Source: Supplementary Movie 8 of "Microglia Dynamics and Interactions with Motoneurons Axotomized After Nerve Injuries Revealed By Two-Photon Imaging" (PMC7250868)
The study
The authors cut the sciatic nerve on one side in adult mice, later prepare living 350 µm spinal cord slices, and use two-photon time-lapse imaging to examine how microglia behave around motoneurons whose axons were cut.

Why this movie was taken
It is part of a comparison of microglia-motoneuron interactions in sham animals and at different times after nerve cut. By file number this is 10 days after the cut; the frame count and printed clock fit the length listed for the 7-day movie better, so the day is unsure. Single panel, ventral horn of a heterozygous CX3CR1-GFP mouse. White: GFP in microglia. Red: cholera toxin b-Alexa 555, injected into the lateral gastrocnemius muscle before injury, which labels its motoneurons as granules in the cell body rather than a uniform fill. GFP can bleed into the red channel. Frames are 30 s apart, 0 to 14.5 min on the printed clock. Scale bar 10 µm.

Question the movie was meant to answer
How do microglia cell bodies and processes behave over time near a labelled, axotomized motoneuron?

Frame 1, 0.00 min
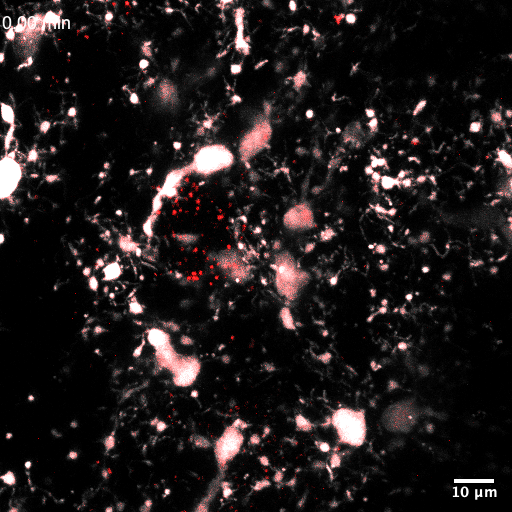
The system is a ventral horn slice in which a lateral gastrocnemius motoneuron, disconnected from its muscle by the nerve cut, lies among GFP-expressing microglia. Cholera toxin b was carried back along the axon before injury and is stored in granules, probably endosomal or lysosomal, so scattered puncta mark the cell body, roughly 25 µm across, while its unlabelled cytoplasm and nucleus stay dark. In healthy cord, microglia keep fairly stationary cell bodies and continually extend and retract fine processes, sampling neurons and synapses. Other work shows that axotomized motoneurons make CSF1, which drives nearby microglia to proliferate and gather around them. The movie asks how cell bodies and processes then behave over minutes.

The microglia already look reactive: many rounded or elongated cell bodies crowd the field, some closely paired, possibly after recent division or migration. One sits at the motoneuron's edge and lays a thick, beaded process about 20 µm along its flank, following the surface like a wrapping arm. Thin branches and bulbous tips, many probably cut across by the optical plane, surround the rest. A dimmer microglial body overlaps the granule field, probably partly out of focus; its cholera toxin-channel signal may be GFP bleed-through, so it is not evidence of engulfment. Contact is clear; motility is still untested.

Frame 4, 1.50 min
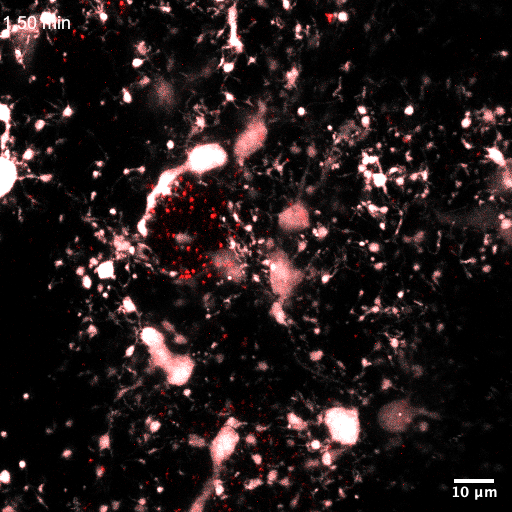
Over 90 seconds the microglia hold their cell bodies in place and remodel only their fine processes, as expected for contact-based surveillance. The somata, including close pairs, keep their spacing to within about 1 µm while the slice drifts, so no migration is evident. The wrapping arm stays on the motoneuron's flank without lengthening, but its inner edge already sends a fine projection with a bright tip among the granules at 0.5 min, and the projections then change shape in every frame. These are probably actin-driven, filopodium-like probes of the neuronal surface. On the lower flank, a strand almost joins the bulb cluster near the arm's end to a small bulb beside the granules by 1.5 min, so more than one stretch of membrane is being contacted. Beyond the elongated body next to the wrapping cell, a branch tip reaches a lone cholera toxin punctum outside the cell body, perhaps in a dendrite.

The motoneuron's larger granules keep their arrangement, with no visible transfer into microglia. Faint puncta and haze appear in its cytoplasm in one step after the first frame, when the same channel also brightens in every microglial cell, so a display or detection change explains them, not granule movement.

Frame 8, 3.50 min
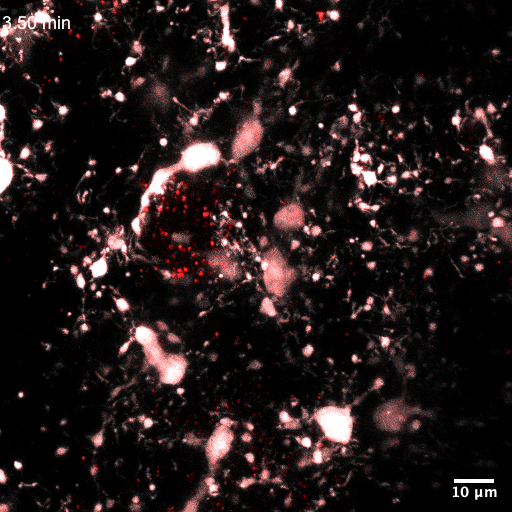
The microglia keep exploring with their fine branches while their bodies stay in place, so surveillance and positioning look uncoupled on this timescale. On the motoneuron's lower flank, the strand between the bulb cluster and the small bulb beside the granules is complete at 2 min and broken by 2.5 to 3 min, while both ends remain: the anchor points outlast the link. Just below the motoneuron, a dot grows a short tail at 2.5 min and becomes a stub nearly 5 µm long by 3.5 min, which suggests real extension, probably by actin assembly at the tip. Beside it, a beaded thread about 9 µm long re-forms at 3.5 min where a shorter one had shown at 0.5 min, so probes can revisit the same ground.

The small elongated profile beyond the opposite flank loses its drawn-out taper and becomes compact, consistent with partial retraction, but the thin thread beneath it does not fade; at 2.5 to 3 min it is longer, about 8 µm. Next to this profile a thin finger at 2.5 min gives way to a small open ring at 3.5 min, perhaps a curled tip or a cup. A large, distant microglial body now has a thin link to a nearby bulb, though focus could explain that. The wrapping arm holds, and no granule visibly passes into a microglial cell.

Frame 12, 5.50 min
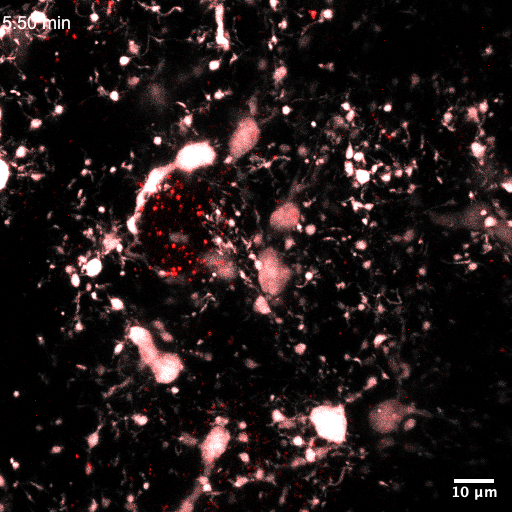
The microglia keep reshaping their thin branches while their bodies hold position, so this looks like repeated local probing rather than steady growth toward the motoneuron. The stub below the motoneuron joins a neighbouring twig by 4 to 4.5 min to make a kinked, branched probe about 7 µm long, and by 5.5 min it has parted from its bulb and stays as an irregular tuft. Its tip has probably switched from directed extension to exploratory branching, although tilt out of the optical plane could also break the line. Above the wrapping cell, a longer branched process is reduced to a bulb and a short curved piece, consistent with retraction. Fine branches along the motoneuron's opposite flank rearrange without forming a continuous covering, and the strand on the lower flank is again interrupted at 4.5 min.

The wrapping arm keeps its length and its bulbous end, supporting an adhesive, long-lasting contact distinct from the changing twigs. The distant microglial body's link to its bulb is still there, so it is more than a one-frame change, though slow focus drift could sustain it. The branch that had reached the lone cholera toxin punctum now runs past it. The motoneuron's granule clusters stay in place, again with no visible uptake by microglia.

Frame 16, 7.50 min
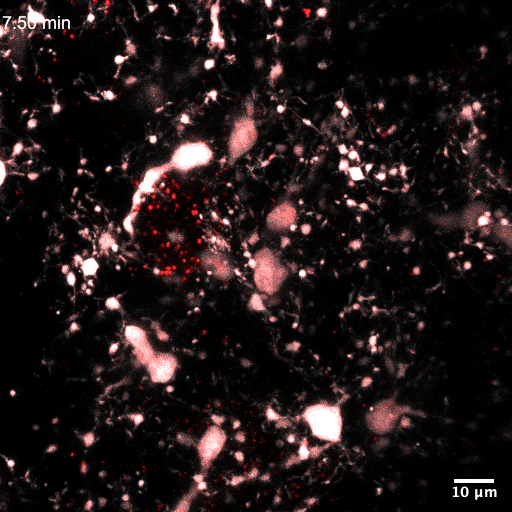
The microglia keep turning over their finest processes within a minute or two, while bodies and thick arms stay put, so long-lived contact and brief sampling run side by side. Well beyond the motoneuron's opposite flank, a hair-thin process about 7 µm long shows at 6.5 min, and by 7.5 min only a short, bent piece remains nearby. A hooked twig below it also loses its shape, while the compact cluster of bulbs above keeps its arrangement. Other bulbs, including some above the wrapping cell, gain slender threads, suggesting that thickened segments or tips can launch new filopodium-like probes, though focus may reveal some of them.

The tuft below the motoneuron still carries a branched stalk at 7 min and is reduced to a few separate bulbs by 7.5 min, which fits a probe that extended, branched and largely withdrew. The distant cell's link to its bulb has faded to a short spur, so that contact, or its place in the focal plane, lasted only a few minutes. The wrapping arm and main granule clusters hold, with no visible uptake.

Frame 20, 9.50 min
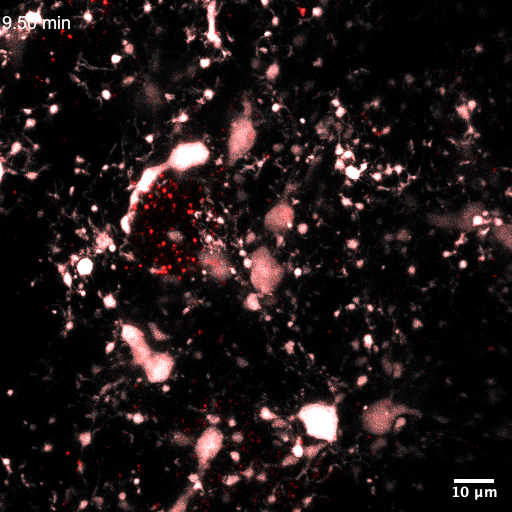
The microglia now send some of their longest fine probes into tissue beside the motoneuron rather than onto it, so surveillance is not confined to the injured cell. Around 8.5 min a hooked thread rises from a bulb just outside the wrapping cell, while a second thread lengthens nearby. By 9.5 min that area holds several slender, kinked filaments. Farther out, a looped, branched process about 10 µm long appears over the last minute, with limbs from two neighbouring bulbs. Growth from existing bulbs suggests rapid, probably actin-driven extension, although a small focus shift could add to it.

Other branches are lost meanwhile: a twig network well beyond the motoneuron breaks up into separate beads, consistent with retraction or exit from the optical plane. The wrapping arm keeps its length, and its inner projections are short and thin. Most cell bodies stay put, but the elongated one above the motoneuron has swung more upright and its centre is now about 1.5 µm farther from the wrapping cell than at the start; slow focus drift through a tilted body could do this, so it is not clear migration. The motoneuron's granule clusters remain, with no visible uptake.

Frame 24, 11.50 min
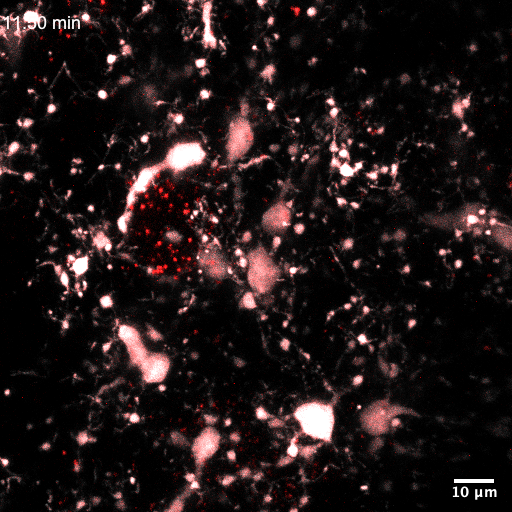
The microglia now consolidate one process while most probes stay transient. Beneath the elongated cell body above the motoneuron, a ragged, twiggy process becomes one smoother bar by 11 to 11.5 min, probably because side filopodia withdraw or merge into the shaft. The bar runs up to, and by 11.5 min past, the lone cholera toxin punctum that its earlier branch had reached, so this contact or overlap has outlasted the twigs around it; whether the punctum lies in a dendrite is a guess. At the same cell body's other end, a bulb puts out a thread about 7 µm long by 10 min toward a smaller bulb, and a thread is still there 90 seconds later on a changed course. By contrast, several twigs that appear above the wrapping cell around 10.5 min are largely gone a minute later.

The looped process farther out is replaced by two thin limbs meeting at a point, consistent with remodelling of the same branch. A blurred strand along the motoneuron's opposite flank probably came into focus rather than grew. Near the edge of the imaged tissue, drift has carried in a round GFP-rimmed body about 3 µm across with a dim interior, which resembles a vacuole or phagosome and keeps its shape; its contents are unknown and it lies far from this motoneuron. The wrapping arm and granule clusters hold, with no visible uptake.

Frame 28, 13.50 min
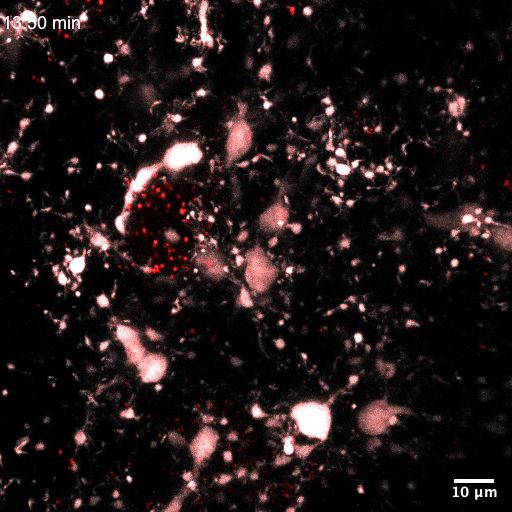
The microglia again span the motoneuron's lower flank while their bodies hold. From the bulbous cluster near the end of the wrapping arm, a short, blunt strand thins and reaches toward the small bulb beside the granule cluster around 12.5 min, and it is nearly continuous at 13 to 13.5 min. The same gap was bridged at 2 min and then opened, so this is a recurrent link between two lasting contact points rather than a first advance along the membrane, though focus could complete the line. Its tip meeting granules is overlap or proximity, not evidence of uptake.

Below the elongated pair of cell bodies, one bulb sprouts several short filopodia at 12 min that are largely gone by 13 min. Near it, curled twigs give way to a straighter thread toward another bulb, present from 12.5 min on. The link between bulbs near the elongated body above the motoneuron breaks into remnants, and the two-limbed process farther out loses one limb while the other keeps changing shape. By contrast, the smooth bar beneath that body persists, still at the cholera toxin punctum, and a thin thread below the small profile beyond the opposite flank stays continuous for about 8 µm. The wrapping arm and granule clusters hold.

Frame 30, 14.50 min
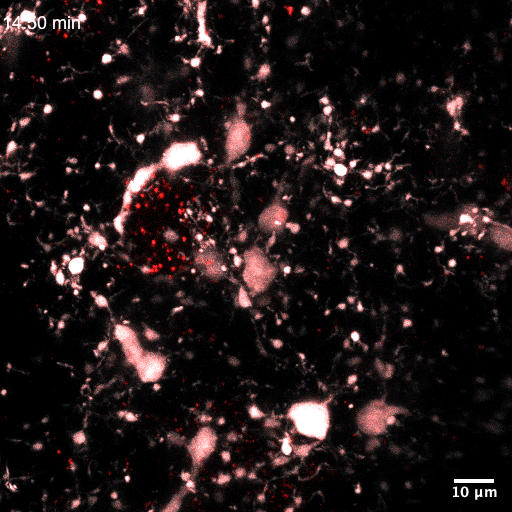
The microglia end the sequence still rebuilding their finest branches while their main contacts hold. Beside the elongated pair of bodies below the motoneuron, a round bulb first bears short hairs, then by 14.5 min is drawn out and joined to the near end of the pair by a thin thread. The bulb may be part of that cell's own process, with the thread newly extended or brought into focus. On the pair's outer side, a thread appears at 14 min and shortens within 30 seconds, while the branch beneath it rearranges into small loops. Loops like these could be curling filopodia; nothing shows that they enclose cargo.

The strand along the motoneuron's lower flank is complete at 14 min and interrupted again by 14.5 min, so this link makes and breaks between stable ends and does not extend the wrap. The wrapping arm itself stays attached, with fresh short projections on its inner edge, and the smooth bar beside the elongated body above still touches its cholera toxin punctum. That elongated body is now about 3 µm farther from the wrapping cell than at the start, a slow, steady shift that focus drift through a tilted cell could produce. The motoneuron's granule clusters also persist: this movie supports sustained contact with rapid local probing, but shows no uptake of motoneuron material.

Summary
Microglia around this axotomized motoneuron kept thick arms and nearly all cell bodies in place while rebuilding their fine processes within minutes. From 0 to 14.5 min, as the slice drifted about 8 µm, the distances between most somata changed by less than about 1 to 3 µm; the largest change, about 3 µm, was in an elongated body above the motoneuron that also swung upright, probably through slow focus drift. One microglial arm, about 20 µm long, stayed along the motoneuron's flank throughout, with small projections on its inner edge from 0.5 min that came and went until the end. On the lower flank, a strand between two lasting bulbs was complete at 2 min, broken at 4.5 and 9.5 min, complete again at 14 min and interrupted at 14.5 min. Below the neuron, a probe grew from a dot to about 5 µm by 3.5 min and 7 µm by 4.5 min, branched, and was down to separate bulbs by 7.5 min. Other probes entered tissue beside the neuron (8.5–9.5 min). A few thin processes lasted, including one that smoothed into a bar by 11.5 min. The fine probes are probably actin-driven, and the arm probably adhesive, but neither mechanism was measured. The motoneuron kept its main cholera toxin granule clusters; the haze added after the first frame is a display or detection step.

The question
This movie answers the question for one motoneuron. Microglial bodies neither clearly migrated nor divided over 14.5 min, one thick arm kept contact, and fine processes extended and retracted repeatedly. The frames at 0, 3.5, 7.5, 11.5 and 14.5 min show the persistent arm; the probe at 2.5–7.5 min and the lower-flank strand at 2, 4.5 and 14 min are the clearest extension and retraction. The study's 7-day clip has the same 30 frames and clock, so length does not argue against day 10, and its behaviour differs: there one cell sends a thick process roughly 20 µm to the motoneuron within about 10 min. That contrast fits a published account of the work, in which first-week processes end in phagocytic cups and retract, while in the second week some bodies and main processes attach and thin filopodium-like processes scan the surface (PMC9265514). It remains one field per day. No uptake of motoneuron material was seen, but a single optical plane, bleed-through and the short recording cannot exclude it. Slicing itself also retracts microglial processes and moves cell bodies in hippocampus (PMC11208608), so not every reactive feature need come from the nerve cut.

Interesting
First, the flanks carry different contacts: one continuous arm on one side, small bulbs and changing twigs on the other, and a link that makes and breaks between fixed ends below. Stable wrapping and sampling may occupy different membrane domains, perhaps with different synapses. The pattern is clear in this plane; its meaning is speculative. Volumetric imaging followed by synaptic staining or electron microscopy of the same cell would test it.

Second, a pale profile 3–5 µm wide stays visible inside the granule field but shifts about 5 µm across it, away from the wrapping arm. It is therefore not fixed to the granules. It could be a microglial process sliding over or under the motoneuron, or an oblique process cut at a changing depth as focus drifts; the latter is likelier because the elongated body above shifts the same way. Z-stacks with a neuronal membrane label and separated emission spectra would tell.

Third, many bulbs outlast the threads they bear, as in the compact cluster beyond the motoneuron and the bulb beside its granules. Bulbs may be stable bases for probes, though some may be processes in cross-section; confidence is moderate. Faster volumetric imaging with actin and microtubule reporters, plus actin inhibition, would test this.

Fourth, a microglial process meets a lone cholera toxin punctum by 1.5 min and is still at it at 14.5 min, and a GFP-rimmed, vacuole-like body about 3 µm across persists far from the neuron from about 8 min. The contact may mark a dendrite and the body a phagosome, but neither is identified. Dendrite labelling and CD68 staining of the same field would test both.

